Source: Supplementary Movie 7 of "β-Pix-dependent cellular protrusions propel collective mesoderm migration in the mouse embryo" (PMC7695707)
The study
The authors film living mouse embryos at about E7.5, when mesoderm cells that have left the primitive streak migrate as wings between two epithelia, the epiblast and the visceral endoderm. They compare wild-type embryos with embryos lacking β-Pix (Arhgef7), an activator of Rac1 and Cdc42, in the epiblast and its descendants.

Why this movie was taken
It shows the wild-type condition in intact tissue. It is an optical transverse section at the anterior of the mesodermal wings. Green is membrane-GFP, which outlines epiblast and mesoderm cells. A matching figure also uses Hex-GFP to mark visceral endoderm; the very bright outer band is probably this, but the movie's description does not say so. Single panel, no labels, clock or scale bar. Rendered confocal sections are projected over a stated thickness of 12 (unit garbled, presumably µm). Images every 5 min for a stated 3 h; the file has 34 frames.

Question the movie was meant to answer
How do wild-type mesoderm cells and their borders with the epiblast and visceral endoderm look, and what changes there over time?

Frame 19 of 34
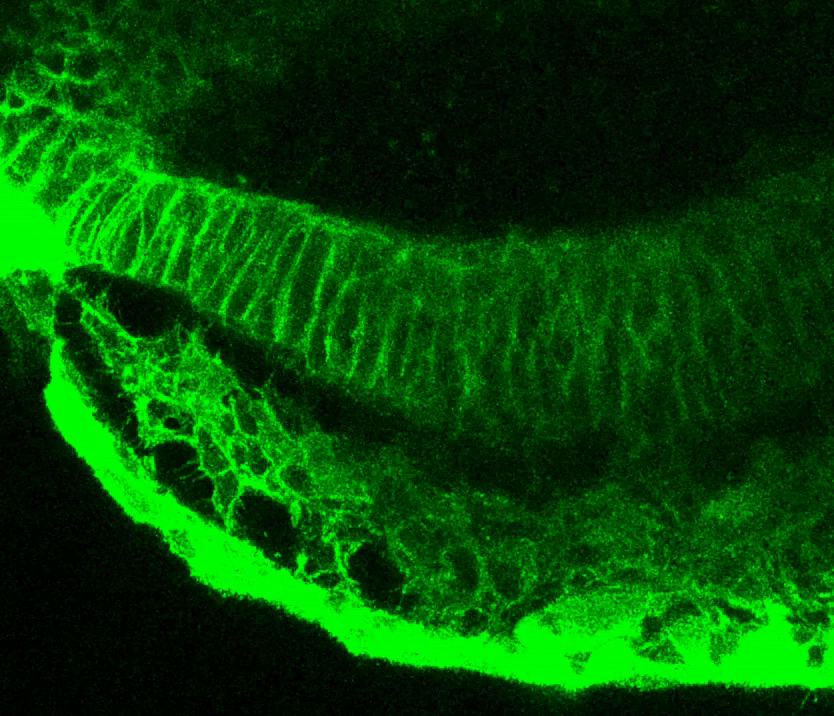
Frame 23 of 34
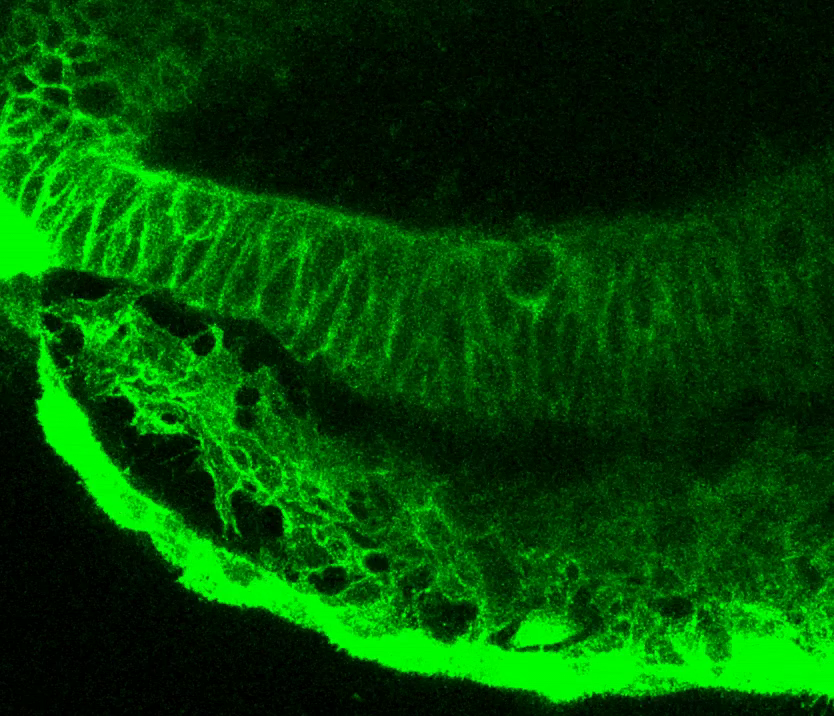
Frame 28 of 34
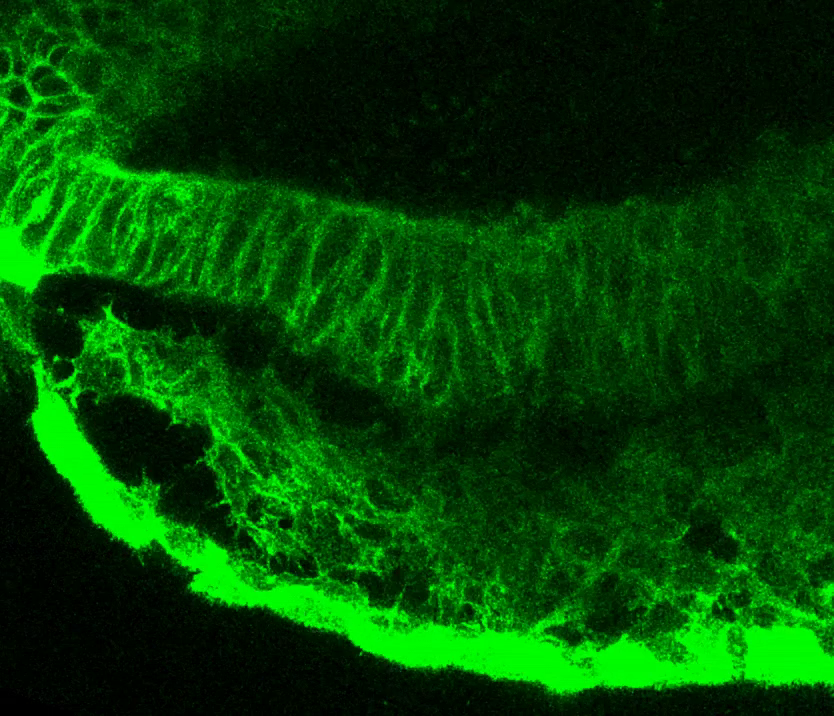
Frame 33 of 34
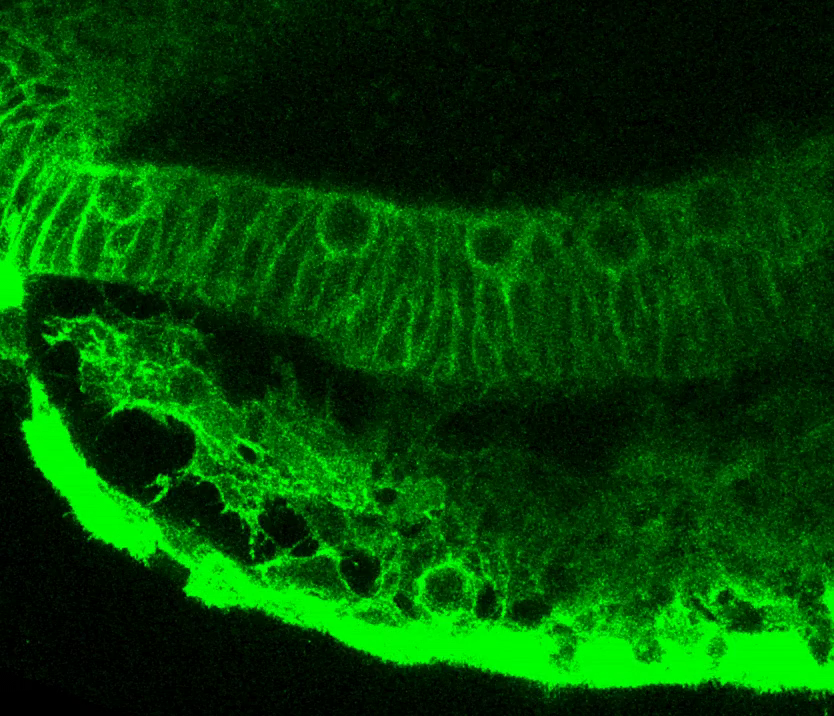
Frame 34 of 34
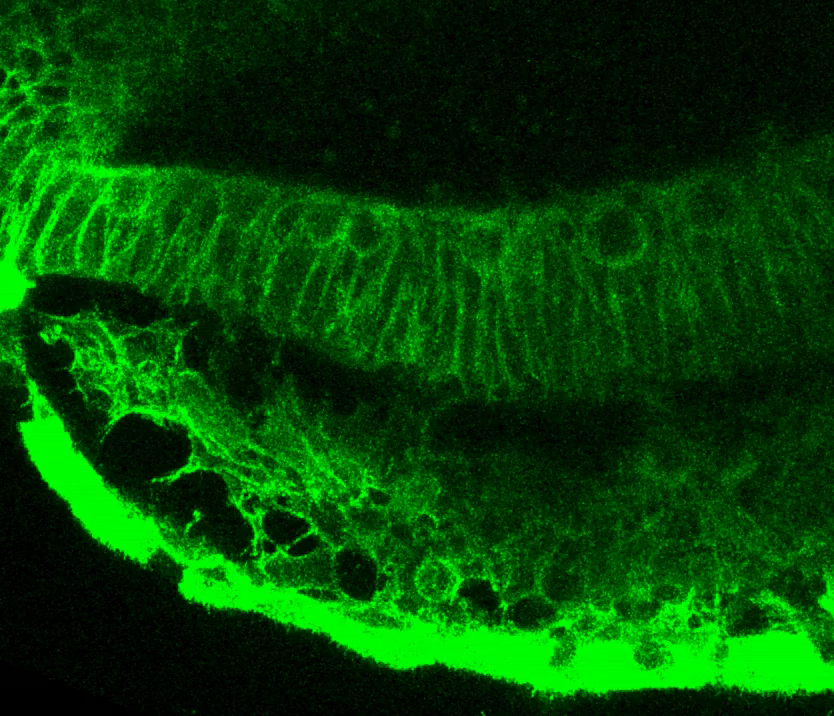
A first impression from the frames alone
A mesoderm process shortens, leaving a membrane fragment near the endoderm, and a tuft then stands there. Seen: a process reaches toward the endoderm (26). A compact bright fragment then lies near the endoderm with a faint thread back toward the mesoderm (27), and a tuft stands at about that place (28), fans into fingers (30) and meets mesoderm strands (29, 31). Inference: mesoderm may leave adhesive membrane behind, like a retraction fibre or migrasome-like remnant, which later processes reuse. Alternatively endoderm itself sends a protrusion. Either would mean contact sites carry a local memory or are built from both sides.

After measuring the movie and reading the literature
Endoderm reaches back to touch mesoderm
In one event in a living mouse embryo, a mesoderm process thins out, a bright knob appears beside the endoderm, and a fingered tuft then stands on the endoderm there, most simply because both layers send out protrusions, as the authors already report.

The deciding test, two colours on this same event, cannot be run: the movie has one colour. So the tuft's tissue of origin remains an inference from one event.

Mesoderm cells cross a gap between two epithelia, touching both with thin protrusions. The reader saw a mesoderm process shorten, leave a bright fragment near the endoderm, and a tuft appear there. That sequence is present. A beaded process nearly reaches the endoderm in frame 26; a compact knob sits there in 27; a tuft stands within a few pixels in 28, fans out in 30 and is gone from the measured strip in 32. Endoderm shift from 27 to 28 is about 1.4 pixels.

I asked at what brightness the tuft remains joined to each layer. The endoderm wins in 4 of 4 frames, 28-31: 151, 120, 130, 110 against 19, 34, 39, 80 for mesoderm. Visible mesoderm processes gave the opposite in 6 of 7 readings. Several results weaken this. Glow near the saturated endoderm could supply the last few pixels of a join. A mesoderm stalk outside the slab would look the same. The thread's weakest link, 20, is barely above empty gap, 13-18. Mesoderm contact in frame 29 was not reproduced once detours were excluded; only frame 31 shows it clearly.

The authors supply the missing colour from other embryos. Fig. 4c's legend says protrusions emanate from both layers, and Supplementary Fig. 3k shows endoderm protrusions sent toward mesoderm. Contact from both sides is therefore already in the paper, in legends and without timing. Supplementary Fig. 2 adds the gap but not this event.

Memory of contact sites is not supported. Signal along the endoderm stays correlated for about 10 min (0.47, 0.27) and falls to 0.03 at 30 min; time-shuffled controls span 0 to 0.16. Re-occupation is above baseline for 15 min and below it at 30 min. That matches structures living about 20 min, but a rare event would escape this test. Isolated fragments occur in 14 of 25 frames, so a fragment alone is unremarkable. None of four other movies showed the sequence; only Movie 8 is comparable.

Nearest opened paper is the source itself; mouse mesoderm protrusions to the endoderm and zebrafish migrasomes come next. What is left as new is the order of events in one case. Whether a left-behind tip triggers an endoderm response is untested.

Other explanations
1. Mesoderm leaves membrane that is later reused. For: 1 knob followed by 1 tuft within a few pixels; the strip correlation stays raised for 10 min (0.47, 0.27), and re-occupation (0.49, 0.34, 0.19) stays above the 0.107 baseline for 15 min. Against: it is 0.12 at 20 min and 0.03 at 30 min, so no memory beyond the structures' own lifetime is needed. At the looser threshold (60), re-occupation at 20 min, 0.26, is still slightly above its 0.206 baseline. The test mixes both tissues, so it cannot exclude one rare event. Reuse about 6%; a tip left attached for a while, without reuse, about 20%. 
2. Tuft is the spread foot of a mesoderm process with its stalk outside the slab. For: similar fan-like ends in mosaic mesoderm (Movie 10; Fig. 4h). Against: weak mesoderm links in frames 28-30 (19-39), though an out-of-slab stalk would give the same. About 23%. 
3. A cell entering or leaving the endoderm: no cell body seen. About 5%. 
4. Drift or display as the whole explanation: under 5%.

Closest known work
PMC7695707 (source, opened): the nearest; protrusions from both mesoderm and endoderm in two colours. Left as new: only the time order of one event (process thins, knob, tuft). 
PMC6450669 (opened in passages): mouse mesoderm sends thin protrusions to the visceral endoderm's basement membrane, densest on that side; passages read report no endoderm protrusions or left-behind membrane. 
PMC10698254 (review, opened in passages): migrasomes shed by mesodermal and endodermal cells in zebrafish gastrulation; same idea as the remnant, other organism, marker-based. 
PMC9203819 (not opened; abstract start): two-sided cytoneme contacts in Drosophila.

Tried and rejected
Drift and repeated frames. Knob as a demonstrated free fragment: not shown, since it joins the endoderm at 93, partly perhaps by glow. Earlier unrestricted mesoderm links (79 in frame 27, 51 in 28, 117 in 29, 45 in 30) replaced by corridor values 29, 19, 34, 39. A narrower corridor in frame 27 gave 20. Long site memory: not found. The edge tracer fails at the far right in frames 28-34, and early frames are filled by mesoderm, so only the central stretch of later frames was used. Isolated fragments at threshold 70 occur in 14 of 25 frames 10-34, some of them beside mesoderm rather than endoderm; how often a knob precedes a tuft was not measured. No scale in micrometres was fixed.

